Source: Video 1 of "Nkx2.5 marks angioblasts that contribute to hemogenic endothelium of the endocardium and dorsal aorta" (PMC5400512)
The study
The authors use enhancer reporters and live imaging in chick embryos, and genetic lineage tracing in mice, to follow early cardiovascular progenitor populations in time and space.

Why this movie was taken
It is part of the basic description of one reporter. A conserved 830 bp regulatory element flanking the mouse Isl1 gene was placed upstream of a minimal promoter and GFP. The plasmid was electroporated at St. 3 into a chick embryo cultured outside the egg. Green is GFP driven by this element; only cells that took up the plasmid can report. The opening card reads "mouse Isl1 enhancer". A single field is shown after the card; the dim grey background is probably bright field, but the caption does not say so. The time lapse runs from St. 5 to St. 11. Labels that may appear are oft (outflow) and inf (inflow). Frame interval and scale are not given.

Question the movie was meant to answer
Where is the Isl1 element active in the living embryo, and how does the pattern of labelled cells change as the embryo develops?

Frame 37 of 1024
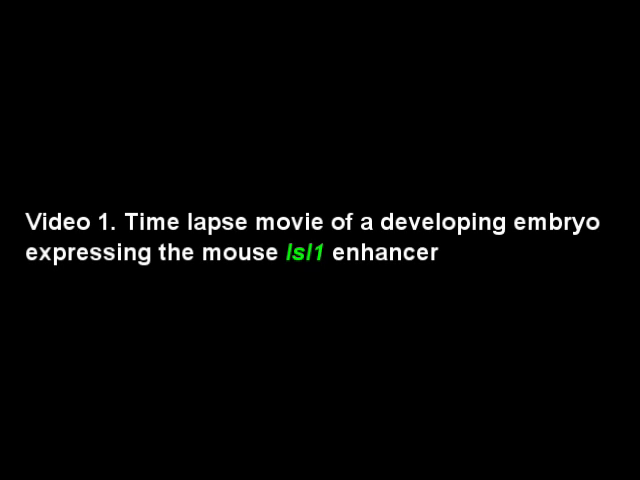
The system is the early chick embryo, filmed while its mesoderm builds a heart. In the chick, cardiac progenitors leave the primitive streak during gastrulation (around St. 3-4), migrate forward and outward, and settle in paired fields of anterior lateral mesoderm. As the foregut folds, these fields meet at the ventral midline and form a tube, which by about St. 10-11 is beating and starting to loop. Differentiating first-lineage cells make the initial tube; neighbouring progenitors stay undifferentiated longer and are added at its outflow and inflow ends. In other work, the LIM-homeodomain factor Isl1 marks many of these late-added cells, although it is also expressed more widely, including in foregut endoderm.

Here a mouse Isl1 element drives GFP, so a cell glows only if it took up plasmid and its transcription factors can activate the element. Dark cells are therefore ambiguous. GFP also outlasts transcription, so a labelled cell may have already shut the element off. The test is whether a conserved mouse sequence is read by chick cells, where, and where those cells end up.

This frame is only the title card, so it shows no embryo and says nothing yet about enhancer activity. From the background, filming should start at St. 5, after ingression of many cardiac progenitors but before a heart tube exists.

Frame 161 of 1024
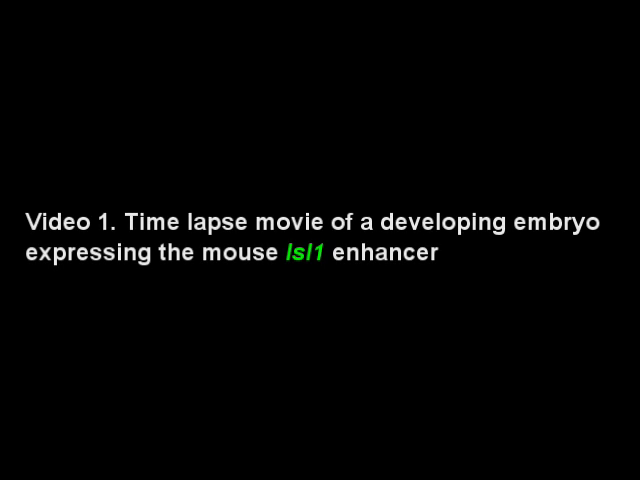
The embryo is still not on view: the title card persists and is only beginning to fade, so no cell, tissue or GFP signal has been recorded and nothing can be said yet about where the Isl1 element is active. Because the card occupies at least the first 161 of 1024 frames, frame number cannot be read as developmental time from the start; the St. 5 to St. 11 interval must fit into the frames that follow.

When the embryo appears, the first useful observation will be whether any cells already report at about St. 5. GFP has to be transcribed, translated and folded before it glows, which usually takes hours, so labelled cells at that point would mean the element had been switched on earlier, probably soon after electroporation at St. 3 and around the time cardiac mesoderm leaves the streak.

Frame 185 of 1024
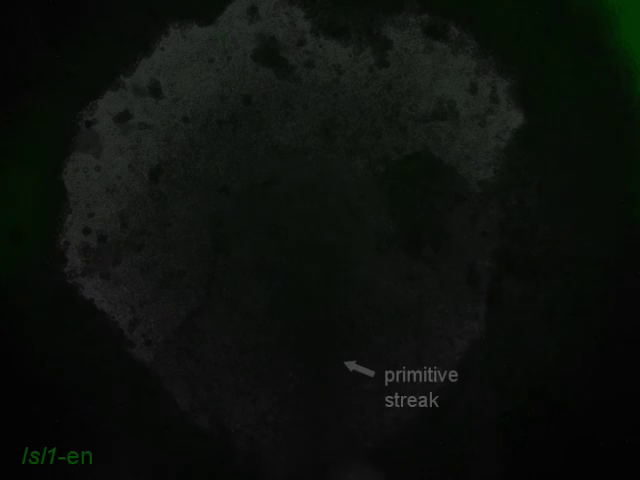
The embryo is now on view as a flat gastrula-stage disc, before any visible folding of head, foregut or heart. The opaque surround is probably the yolk-rich area opaca, which supports and feeds the embryo and passes little light. The brighter disc inside it is probably the area pellucida, where the body forms; its textured, yolk-speckled cap at the front and sides may still be lined by yolky hypoblast, which in other work does not join the body. The label marks the primitive streak, where epiblast cells ingress to become mesoderm and endoderm. At about St. 5, many heart progenitors should already have left it and be spreading forward and sideways, though their migration cannot be seen here.

No cell within the disc clearly reports Isl1-element activity. The diffuse glow outside the disc has no cellular form and is probably background. Because the picture is still fading in, weak GFP could be missed, so this does not yet show that the element is silent; recently activated cells might also not have accumulated enough GFP.

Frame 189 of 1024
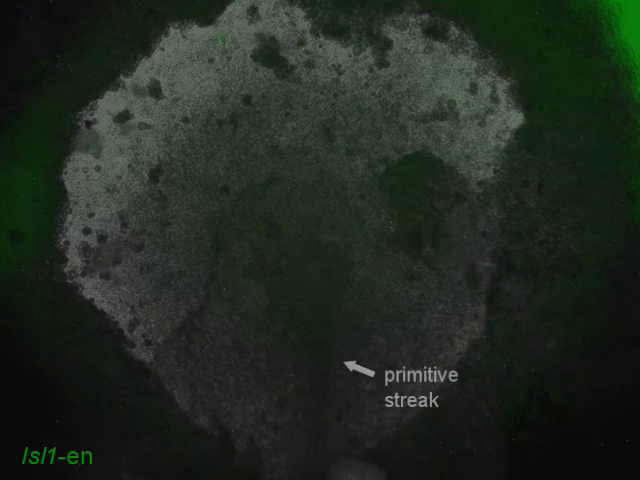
The embryo has not visibly developed over this interval: the same cells and landmarks stay in place while the picture fades in, so the overall brightening is not the Isl1 element switching on. The clearer view does support the earlier reading of a flat gastrula, with a faint midline groove where the streak is marked, and no head fold, somites or heart tube.

It also makes the absence of a reporting group more convincing. Only a weak haze lies over the smooth central tissue, with no cell outlines and a similar glow outside the disc, so it is probably background. One small spot in the yolk-speckled cap, near the front rim and far from the streak, is too isolated to count as a pattern; it could be a single labelled cell or debris. Cardiac mesoderm that took up plasmid at St. 3 may therefore not yet be reading the element, or may be transcribing it with too little mature GFP to detect. Low plasmid uptake also remains possible.

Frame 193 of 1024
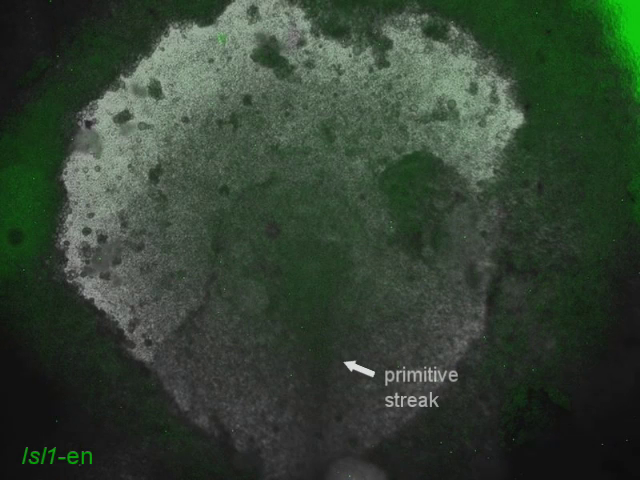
The embryo is unchanged: its rim, midline and yolky landmarks hold position while the picture finishes fading in, so this is still the flat, roughly St. 5 gastrula, and the brightening says nothing about enhancer activity.

With the view clearer, the area pellucida still has no discrete GFP-positive cells beside or ahead of the streak, where migrating cardiac mesoderm would be expected. A faint haze in front of the labelled streak is now easier to see, but it has no cellular grain. Similar haze shows in the darker patch to one side and beyond the embryo's edge, so it is probably background showing through where the bright-field image is dim. Very weak, out-of-focus GFP in deeper mesoderm cannot be excluded. If the haze is early reporter activity, it should later resolve into individual cells that move with the tissue; background should not.

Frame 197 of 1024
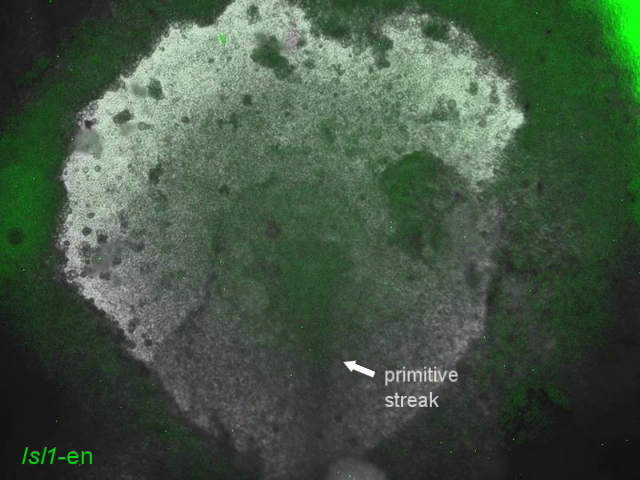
The embryo shows no visible development over this interval. Its rim, yolky landmarks and streak groove stay in place, while the haze brightens along with the whole picture, including the area outside the embryo, as the fade-in ends. This is therefore not the Isl1 element switching on.

A few pinpoint specks are now easier to see in the area pellucida and around its edge, but they are far smaller than a cell, lie on both sides of the embryo's border and do not cluster where cardiac mesoderm should be, so they are probably noise or debris. The display is now close to full brightness, which makes this a fair starting point: at about St. 5 no group of cells detectably reports the element. Progenitors that have left the streak may not yet be activating it, or their GFP may still be too scarce. Labelled cells that appear later would have to come from continued GFP build-up or new activation, not from the fade-in.

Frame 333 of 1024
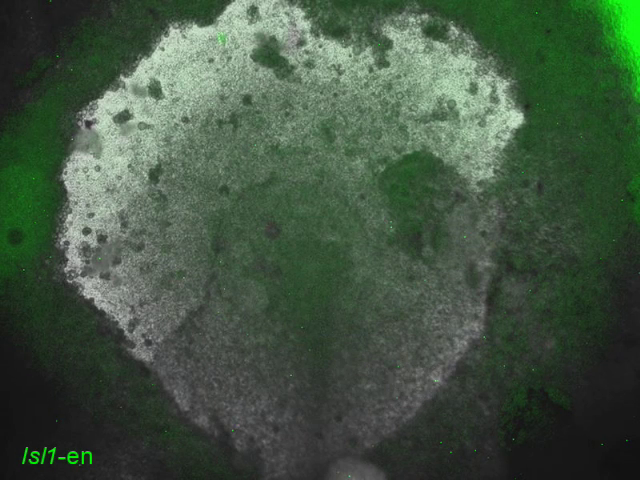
The embryo has not developed over this interval. The streak groove, the yolk-speckled cap and the tissue texture keep exactly the same positions. In a living gastrula, ingressing cells and spreading mesoderm would shift the tissue over hours, so this is almost certainly one starting image held on screen while the streak was labelled. The lack of new GFP here therefore cannot be read as the Isl1 element staying silent over time, and the persistence of the pinpoint specks does not make them cells.

With the label gone, the tissue beside the posterior streak is uncovered. It holds only a few more isolated specks, with no group of reporting cells. The starting point stands: at about St. 5, neither the streak nor the mesoderm-forming region beside it detectably reports the element, though low plasmid uptake or too little mature GFP could also explain this.

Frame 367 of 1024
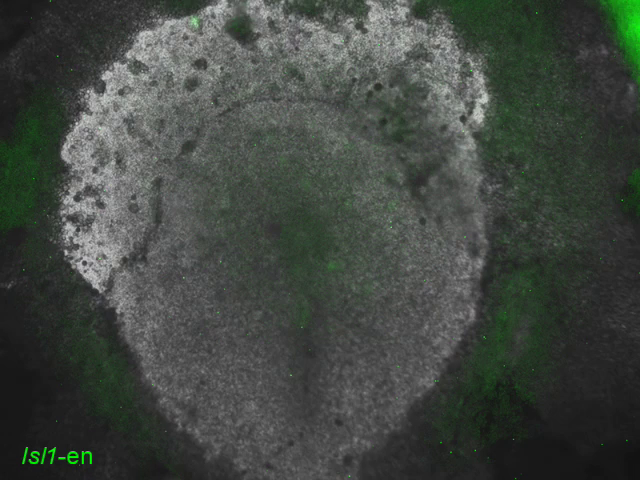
The living embryo is now developing, and its lower layers spread forward. A thin dark arc sweeps forward and outward from ahead of the streak; the smooth sheet behind it enlarges while the yolk-speckled cap in front of it narrows. The cap's yolk clumps also move forward, but only about half as far as the arc, and the outer border with the area opaca does not widen, so one sheet is advancing at the expense of another. In the chick, definitive endoderm leaving the streak displaces the hypoblast to the edge of the area pellucida (PMC2000891). The arc is therefore probably that endoderm front, although the leading edge of the mesoderm could lie there too. No head fold or somites are evident.

Late in the interval, a few faint, roughly cell-sized GFP patches appear beside the midline, near the front of the streak, while background haze falls everywhere. That contrast favours the first cells reporting the Isl1 element, but the patches are too weak and brief to identify as cardiac mesoderm rather than endoderm or midline tissue.

The pinpoint specks stay fixed while tissue slides past, so they are probably camera pixels. The spot in the cap near the front rim does travel with the tissue, so it may be an isolated labelled cell or attached debris.

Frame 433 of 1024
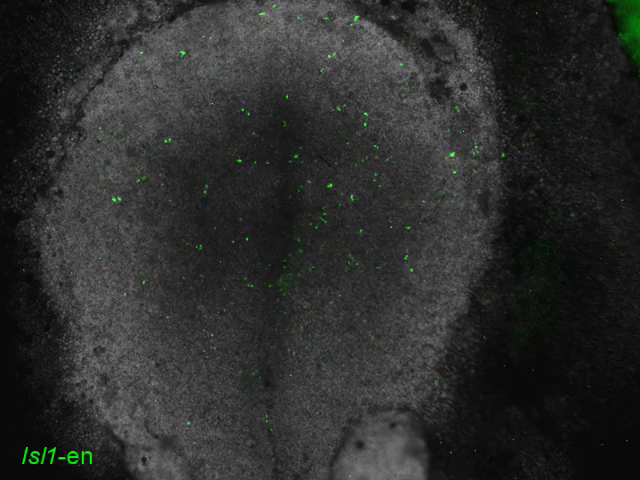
The embryo now contains many cells that report the Isl1 element, so chick factors can read this mouse sequence before any heart tube is visible. The cells are scattered across both sides of the area pellucida, with more on one side of the midline than the other and some near its front border. This mosaic could combine patchy plasmid uptake with broad activation. Their germ layer is unresolved, so they cannot all be called cardiac mesoderm.

The cells did not all switch on at once. Sharp spots appear briefly, blur into weak patches, then return abruptly, probably as focus changes, so GFP was already present in some cells earlier. This supports the faint patches near the streak as real reporters and weakens the earlier case for silence at St. 5. The spot travelling with the front rim sharpens at the same moment as the others, so it is probably a labelled cell too, outside the region where the heart forms.

Meanwhile, the arc keeps advancing until the yolk-speckled cap is squeezed into a thin crescent along the front border of the area pellucida. That fits hypoblast pushed outward by endoderm and supports the arc as the endoderm front. A darker midline zone extends forward, probably thickening neural plate above the elongating head process.

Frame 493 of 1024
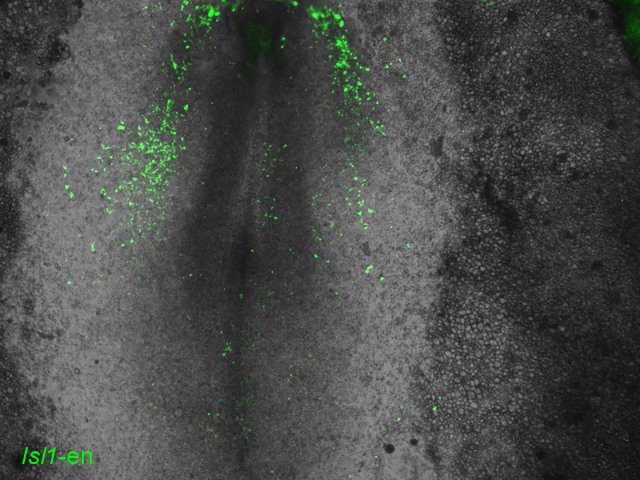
The embryo now concentrates Isl1-element activity in two bands flanking the neural plate, where the anterior lateral plate should lie. This fits paired heart fields, although endoderm beneath them could contribute. The bands emerge gradually: one side leads near the front, then many faint cells appear and brighten in a broader patch on the other. So much of the gain is probably new activation or GFP accumulation, with cell crowding adding to it. The earlier idea of broad activation masked by patchy uptake now looks incomplete, because strong activity is regional.

Both bands also shift toward the midline while the neural plate narrows and the head moves forward out of view. At the same time the axis lengthens behind them: the dark node at the front of the streak moves backward while the tissue beside it does not, leaving a lighter midline strip, probably head process and notochord beneath the neural plate. Convergent extension and early head and foregut folding probably carry the lateral cells inward; individual migration cannot be separated from this tissue movement. Between the bands, only sparse, mostly dim cells remain, including a small group beside the axis. No heart tube is visible yet.

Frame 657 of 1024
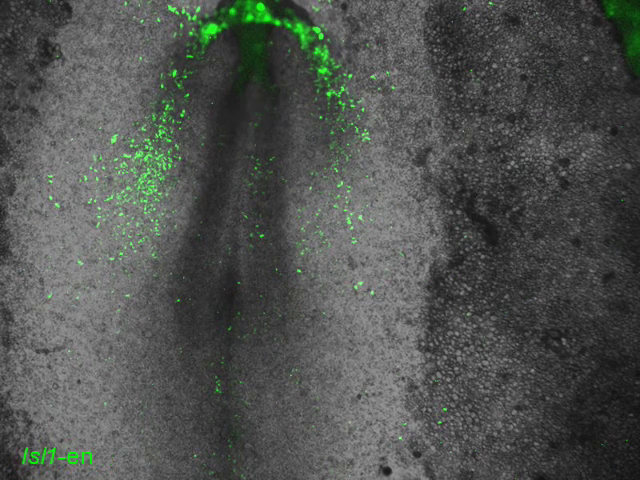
The two heart fields now join across the front of the embryo in one arch of cells reporting the Isl1 element, and the movie labels this the cardiac crescent. That supports the earlier reading of the side bands as paired heart fields. The arch is probably the rim of the anterior intestinal portal, where folding endoderm and heart-forming mesoderm lie together. Signal there is dense, bright and blurred, as expected from cells stacked in a fold, so the brightness need not mean stronger enhancer activity.

Part of this junction was probably already there: rear landmarks and lateral cells slide backward by a similar amount, bringing the front into view. One band nevertheless moves closer to the axis as the neural plate narrows and its edges darken, probably as neural folds rise. A diffuse midline glow behind the arch has no cellular grain and is confined to the dark strip between the head folds, so it is not the field-wide haze seen earlier. It could be deep, out-of-focus reporters, light scattered from the arch or autofluorescence of thick tissue.

All this happens early in the interval; afterwards every cell is fixed, so the picture is being held for labelling.

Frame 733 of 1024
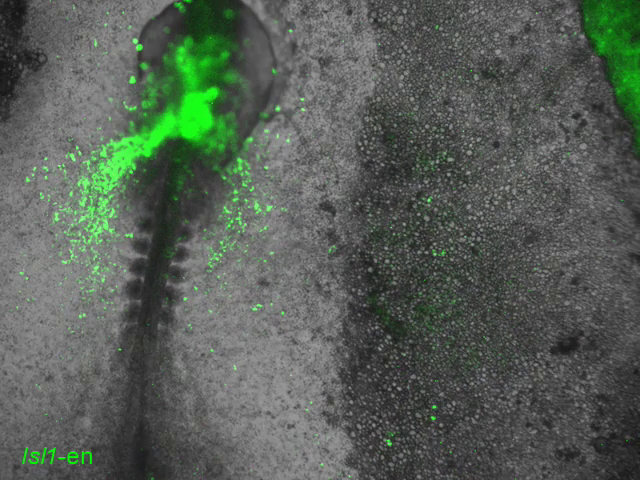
The embryo is folding its foregut and bringing the two heart fields together beneath it. The arch, first drawn as a thin rim, moves back toward the newly formed somites, which themselves hardly shift, while its front fills with reporting cells and its centre condenses into one bright midline mass. This retreat supports reading the arch as the anterior intestinal portal. Folding endoderm probably carries mesoderm inward, with cell migration perhaps contributing. The mass is probably the forming heart tube, but its walls are not resolved and no beating can be judged.

One lateral band tightens into a cord continuous with the mass, as expected of a future inflow limb; the other stays sparse, perhaps from uneven plasmid uptake or focus. Stacked cells and GFP accumulation could both brighten the junction. Blurred reporting cells farther forward in the head could be outflow progenitors, pharyngeal mesoderm or foregut endoderm.

Behind the heart, the node keeps retreating and the axis lengthens in its wake. Five somite pairs become distinct in turn, with a sixth forming, and the neural axis narrows, placing the embryo just past St. 8. The somites themselves hardly report the element.

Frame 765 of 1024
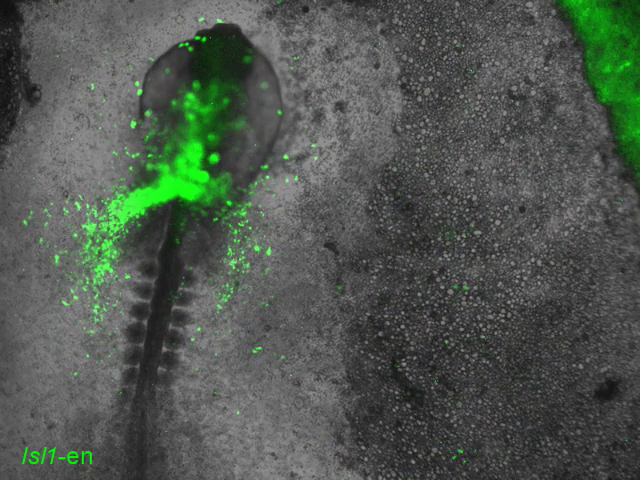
The embryo keeps closing its foregut from front to back, lengthening the region beneath it where the heart forms. The whole embryo slides backward in the field, bringing the tip of the head into view, but the arch moves farther than the somites do and so really retreats toward them, by somewhat less than one somite length. This strengthens its reading as the anterior intestinal portal.

The compact midline mass of Isl1-element reporters gradually resolves into a short column running forward and a thick base joined to one lateral cord. This is probably early tube assembly, with the base on the future inflow side, although stacked cells hide the walls and endoderm may contribute. The lateral cells shorten their front-to-back spread, and their rear edge draws forward relative to the somites, as if being gathered into the portal; the side-to-side imbalance persists.

Reporting cells in the head dim somewhat, which could be focus or GFP dilution rather than enhancer shut-off. Six somite pairs are now distinct, with a seventh forming, and the narrowing, sharper-edged neural axis suggests closing neural folds.

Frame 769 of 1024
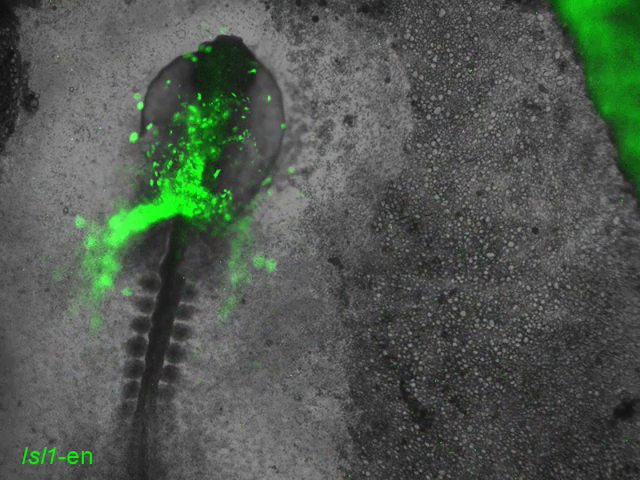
The embryo advances little here, but a change in focal depth exposes its three-dimensional layout. Lateral cells reporting the Isl1 element blur into discs while midline and head cells sharpen, so the two groups lie at different levels. That fits a folded foregut and forming heart set apart from the flatter lateral plate.

The midline column resolves into many small, often elongated cells, crowded at the portal and sparser toward the head. No tube wall or lumen is evident, so the earlier tube reading stays provisional. The forward cells could be outflow progenitors, pharyngeal mesoderm or foregut endoderm.

Reporters also sharpen on the weaker side of the junction, so focus explains part of the imbalance noted earlier, though the opposite cord is still far denser. The head cells' earlier dimming was likewise probably defocus, not enhancer shut-off.

Portal and somites slide backward together by about the same amount, so no further portal retreat is detectable over this short interval.

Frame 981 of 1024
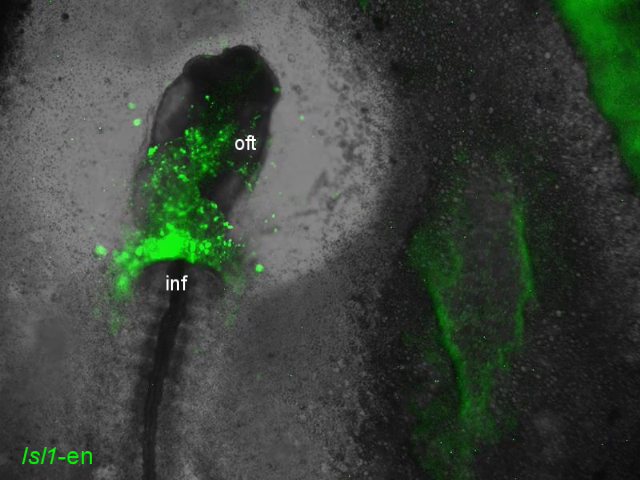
The embryo has assembled a heart tube that bulges to one side, the first visible sign of looping. The midline column of Isl1-element reporters widens into a sac with a convex outer edge and a notch opposite, which supports the earlier provisional tube reading. If this is a ventral view, usual for such cultures, the bulge is toward the embryo's right, as expected. Beating cannot be judged.

Reporting cells span the tube, including a clump at its forward end about as bright as the middle. Descendants of the crescent may populate its whole length, but single cells were not followed and foregut behind the heart could contribute. The inflow stands out as far brighter: there the portal keeps retreating toward the somites, and the lateral cells trailing behind it dwindle, probably as they are gathered into the fold. Their last apparent loss is only a change of focal depth, and one side remains clearly denser. Stacked cells, endoderm in the fold or continued activation could explain the bright inflow; GFP spread through an expanding wall, dilution or enhancer shut-off could explain the dimmer tube.

The loop-shaped glow in the yolky area opaca lacks clear cells and is probably autofluorescence. Once the oft and inf labels appear, the picture is held.

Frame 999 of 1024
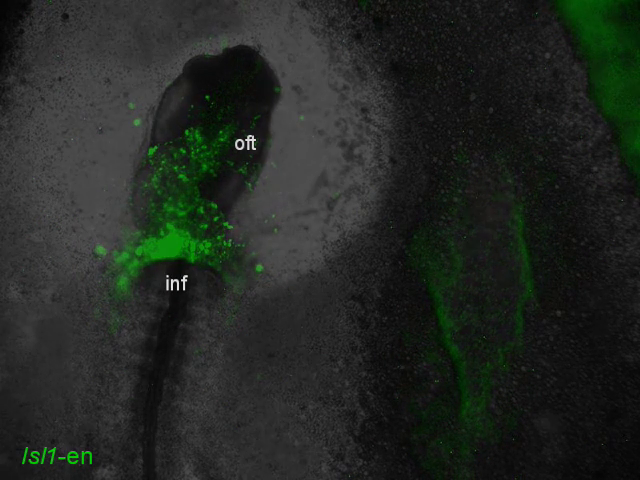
The embryo does not change here. Every reporting cell, the heart outline and the somites keep their positions while GFP, bright-field image and labels all dim together, so this is the movie fading out and not the Isl1 element switching off or GFP decaying.

The held end point shows reporters crowded in the arch around the portal at the inflow, scattered through the bulging tube and clustered again at its forward end, with few in the tissue directly beneath and around the outflow label. The movie supports a chick embryo reading this mouse element in anterior lateral tissue before a tube exists, with labelled cells later found in the heart region. Single cells were not followed, and the foregut lying behind the heart could contribute some of the signal. Whether the element is still active in these cells remains unknown, because GFP outlasts transcription.

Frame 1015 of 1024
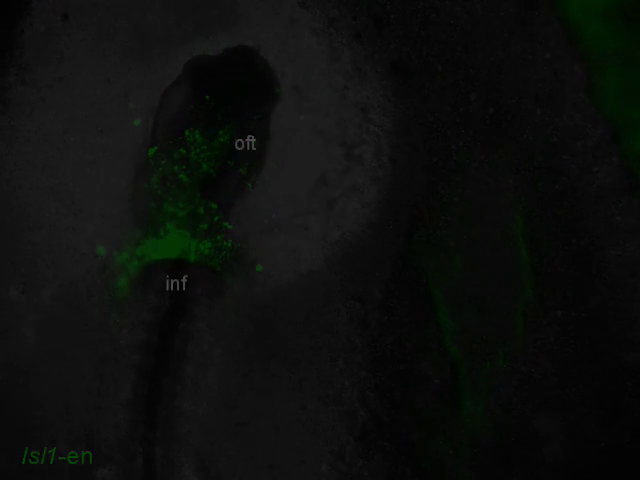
The embryo shows no further development. The reporting cells, the bulging heart outline and the portal arch stay exactly in place while the labels and bright-field image dim with the GFP, so this is still the fade-out of a held picture and not loss of Isl1-element activity. Weakly labelled cells, such as those lateral to the portal and in the head, drop from view first, while the crowded inflow cells last longest. That order follows from their starting brightness and does not mean the element stays active longer at the inflow.

The biological end point is therefore unchanged: at about St. 11, GFP-positive cells are dense around the inflow and scattered through the heart region toward the outflow. Telling continued transcription from inherited GFP would need a short-lived reporter or detection of new reporter RNA, and separating heart wall from foregut endoderm would need sections.

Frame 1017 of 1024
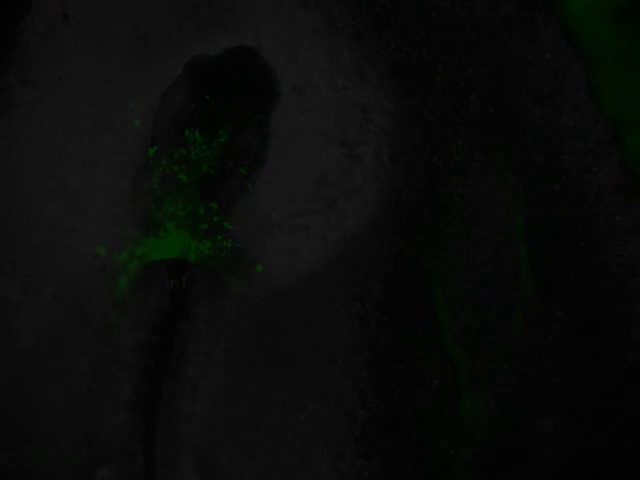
The embryo does not develop here. The reporting cells, heart outline and portal arch keep their positions, so this is still the held St. 11 end point fading out, with no sign of Isl1-element shut-off or GFP loss.

As the outflow label disappears, the tissue it covered comes into view and holds at most a few faint specks, so no group of cells was hidden by the lettering. The label sits beside the forward end of the heart, however, just as the inflow label sits behind the portal, so this patch may be head or foregut tissue and says little about the outflow itself. The clump of reporters next to it, at the forward end of the tube, is the better candidate for outflow cells, though it could also be pharyngeal mesoderm or endoderm. Not all progenitors destined for the outflow need have arrived, since in other work they keep joining the heart after this stage.

Weak reporters in the head and lateral to the portal are still present once the dimness is compensated, confirming that their apparent loss was only the fade.

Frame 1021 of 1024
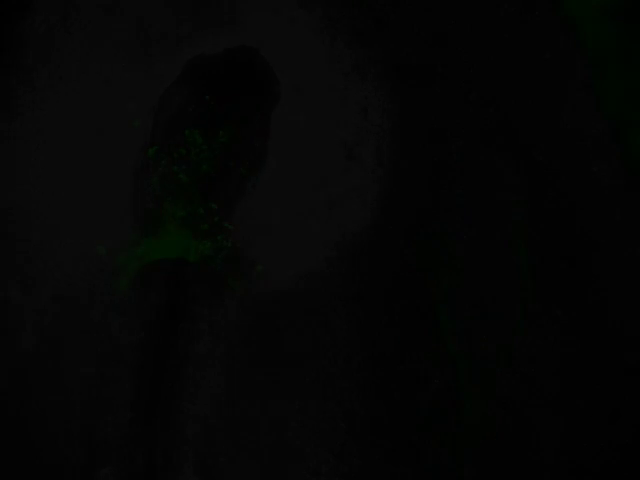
The embryo does not develop over this interval: the portal arch, heart outline and individual reporting cells keep their positions while everything darkens, so this is still the St. 11 end point fading out and not the Isl1 element switching off.

As the inflow label disappears, it uncovers the tissue just behind the portal, where the body axis shows no obvious GFP. The reporter signal therefore stops sharply at the arch's rear margin along the midline, while it continues backward into lateral limbs, strong on one side and much weaker on the other. This fits labelled cells lying in the portal fold and probable inflow tissue, with little activity in the neural tube behind it. Sparse plasmid uptake there could give the same result, and very weak cells would be lost at this dimness. The arch's signal could still come from heart mesoderm, foregut endoderm or both.

